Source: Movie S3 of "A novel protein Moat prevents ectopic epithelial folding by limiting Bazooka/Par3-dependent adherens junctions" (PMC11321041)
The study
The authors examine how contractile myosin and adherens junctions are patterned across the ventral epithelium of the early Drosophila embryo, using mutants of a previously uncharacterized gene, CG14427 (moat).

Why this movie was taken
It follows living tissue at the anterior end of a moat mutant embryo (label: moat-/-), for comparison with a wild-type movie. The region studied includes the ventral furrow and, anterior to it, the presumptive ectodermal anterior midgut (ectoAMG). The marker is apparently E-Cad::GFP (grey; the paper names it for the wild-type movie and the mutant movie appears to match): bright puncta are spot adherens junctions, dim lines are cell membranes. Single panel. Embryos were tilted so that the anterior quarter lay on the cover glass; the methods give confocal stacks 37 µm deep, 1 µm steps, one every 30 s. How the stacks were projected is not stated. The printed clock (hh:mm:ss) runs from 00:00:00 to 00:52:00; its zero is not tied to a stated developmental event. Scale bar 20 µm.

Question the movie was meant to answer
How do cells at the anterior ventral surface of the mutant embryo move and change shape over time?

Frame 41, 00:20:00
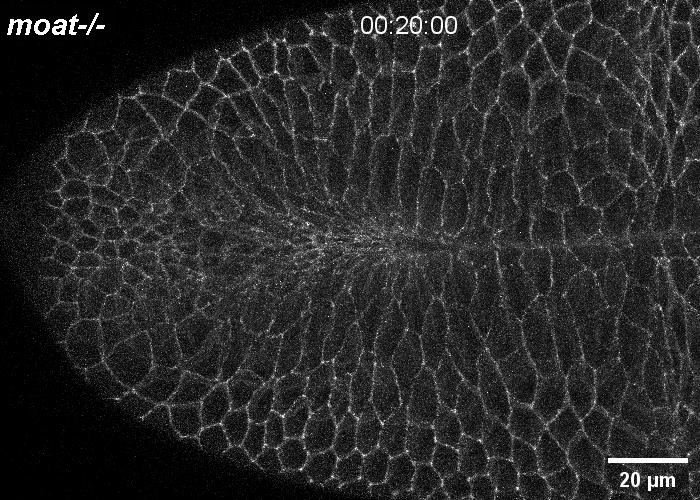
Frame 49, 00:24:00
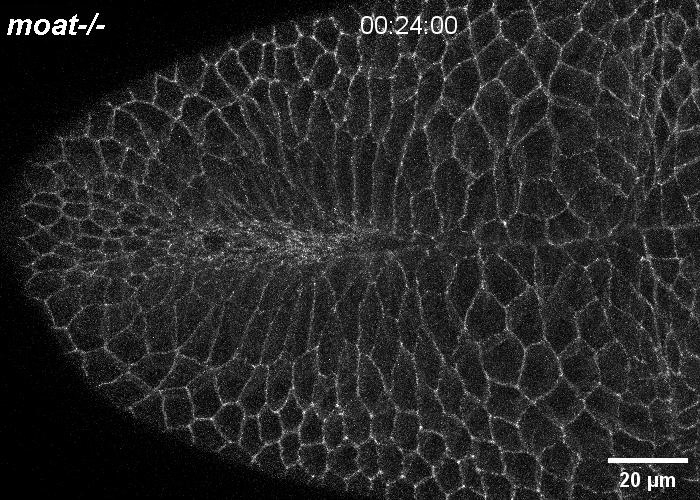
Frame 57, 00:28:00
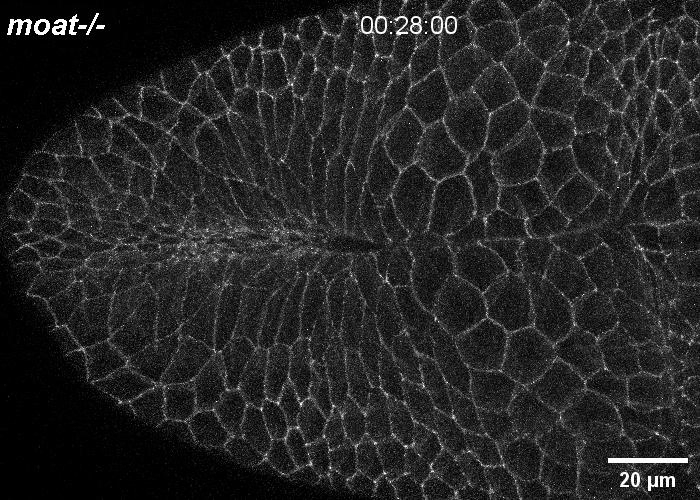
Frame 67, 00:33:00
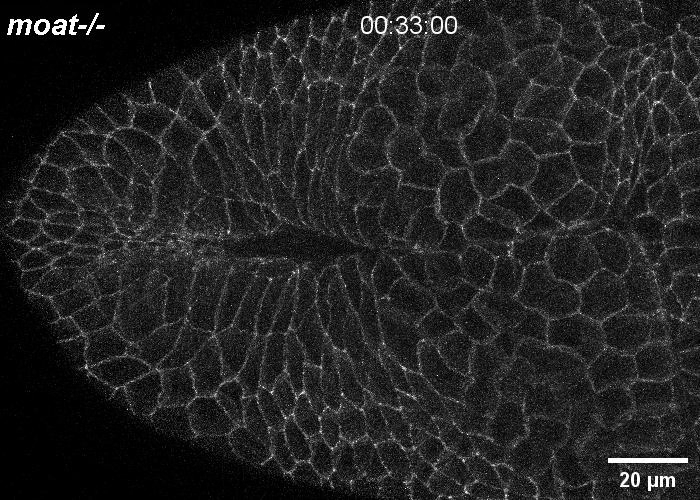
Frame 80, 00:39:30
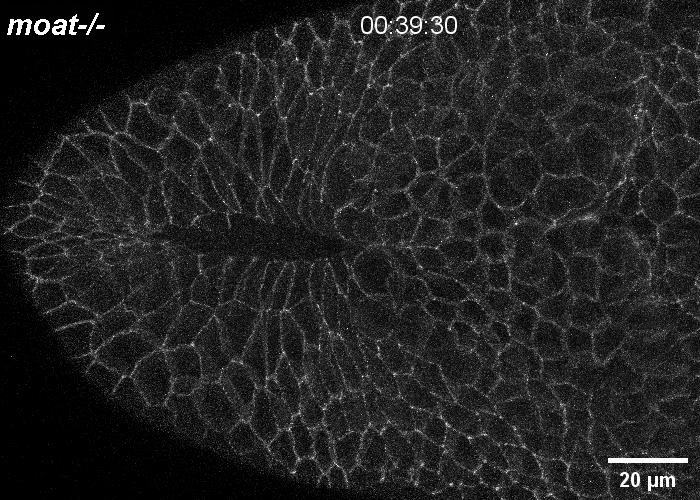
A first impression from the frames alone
The mouth's rear lip sits at the front edge of the rounding and dividing cells. Seen: from about 25:00 broad, rounded cells fill both flanks behind the slit, and long, narrow cells line the slit itself. The sharp change between the two states lies close to the slit's rear end and stays there while the mouth lengthens forward and its rear barely moves. The midline is sealed where cells round and open where they do not. Established: cycle 14 mitoses occur in fixed head domains, and rounding changes apical area and stiffness. Inference: expanding mitotic cells may press the seam shut and pin the rear lip, leaving tissue ahead unsealed. Alternatively, a shared patterning boundary may set both positions. The notes mention mitosis near the fold but not this coincidence.

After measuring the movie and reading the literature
Fold mouth ends near swelling, dividing cells
In one moat mutant fly embryo, the rear end of the extra head fold lies next to a patch of swelling, dividing cells on one flank and slightly ahead of it on the other, but the seam there looks closed before most of those cells swell and stays closed after they shrink, so the cells probably do not press it shut; the cause was not tested.

In moat mutants the presumptive anterior gut surface folds in as a forward extension of the ventral furrow, leaving an open slit. The first reader saw the slit's rear end at the front of a patch of swollen, dividing cells and proposed that swelling seals the seam and pins the lip. The tests that would settle cause (moat embryos without string, a live Gt marker, more embryos) cannot be run here. Everything live below comes from one embryo.

The juxtaposition is partly there. From 29 to 46 min the front of the slit advances about 45 µm while its rear stays within about 6 µm; before that, between 20 and 26 min, the rear moves about 10 µm (by eye). At the five times sampled from 28 to 36 min, a clear jump in apical area within 10 µm of the lip appears in 4 of 5 on the upper flank and 0 of 5 on the lower, where small cells intervene. Cells just behind are less elongated than those just ahead in 16 of 18 flank-times, which lasts beyond the divisions.

The causal idea meets three contrary orderings. Most of the seam is a closed line at 13-15 min, with mostly narrow flanks. It stays closed once daughters are small. Large cells beside the mouth's front later accompany narrowing, not sealing. Against me, enlarged cells appear far behind by about 15-18 min and others are large at 22 min, so onset overlaps the last of the lip's movement; and the projection cannot show depth.

The paper offers a simpler account. In the two displayed fixed moat embryos stained for Gt, the opening's rear meets the Gt-positive cells (Figs 2A, 6A), and the text describes an incomplete tube continuous with the closed tube. I infer two pre-patterned borders lying near each other, at about 65%; simple stalling of closure is the main alternative. The lip follows flank tissue within 1.3-4.3 µm by mask, though the offset grows and by-eye readings give 4-6 µm. Two of two SEM embryos show large cells behind the mouth; Movie S6 seems to be the same embryo.

One feature merits a cheap test. Tissue behind the lip lengthens by about what tissue beside the mouth loses, the total staying at 86-92 µm to 38 min. Mitotic cells compressing neighbours is known in the head (PMC12527948). But shortening starts before most rounding and flow does not accelerate with it, so mitosis may add to it at most. If patterning sets the lip, moat embryos lacking string should keep it at the Gt border.

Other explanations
1. Mitotic swelling seals the seam and pins the lip (first reader): about 10%. For: coincidence on the upper flank, shape contrast in 16 of 18 flank-times, equal and opposite strain; early overlap noted above. Against: most of the seam closes first and it persists afterward; lower-flank area step 0 of 5 at the lip.
2. Furrow closing simply stalls where constriction changes pace, without a fate border: about 20%. Closing runs forward until about f41-f45 and then slows; I cannot separate this from the best explanation.
3. Projection or focus artefact for the juxtaposition: about 2%; slit outline is sharp and lasts over 20 min, and SEMs show the same layout.
Compatible add-on, not a competitor: swelling cells squeeze the tissue beside the mouth and shape how it opens (20%). For: strain balance. Against: shortening starts by f33, and anchor flow does not speed up at rounding (about 3 px/frame before and 2-3 after).

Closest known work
Nearest: PMC12527948 (passages opened): head mitotic cells more than double apical area and compress non-dividing neighbours, which fold next to mitotic domains in cephalic furrow mutants. Same: mitotic patch beside narrow compressed cells and a fold. Differs: head-trunk border, and mitosis precedes folding. PMC11321041 (opened): source; same opening and Gt/ectoAMG border, mitosis not discussed there. PMC12527943 (passages opened): head mitotic expansion and trunk collide; blocking mitosis tested; different site. PMC9262390 (passages opened): furrow forces orient head divisions, the reverse influence. Foe 1989 and Cambridge 1997 seen only as citations. Left as new: the position of the moat mouth's rear relative to a mitotic patch, in one live embryo, without a shown cause.

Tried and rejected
Slit mask before f57 failed: it picked mitotic cells; strips by eye used instead. Midline kymograph: near-vertical rear edge after about f60, blurred earlier. Wild type (S1): rounded cells also lie behind the Y end with a fan of narrow cells between, roughly 18 µm by eye on an approximate scale, and the junction closes; neither repeats nor refutes. Late front-flank rounding as an internal test: narrowing, no sealing; weak, because narrowing also occurs beside narrow cells, partly reverses, and the tissue tilts. S6 is the same embryo; S7 unsuitable.

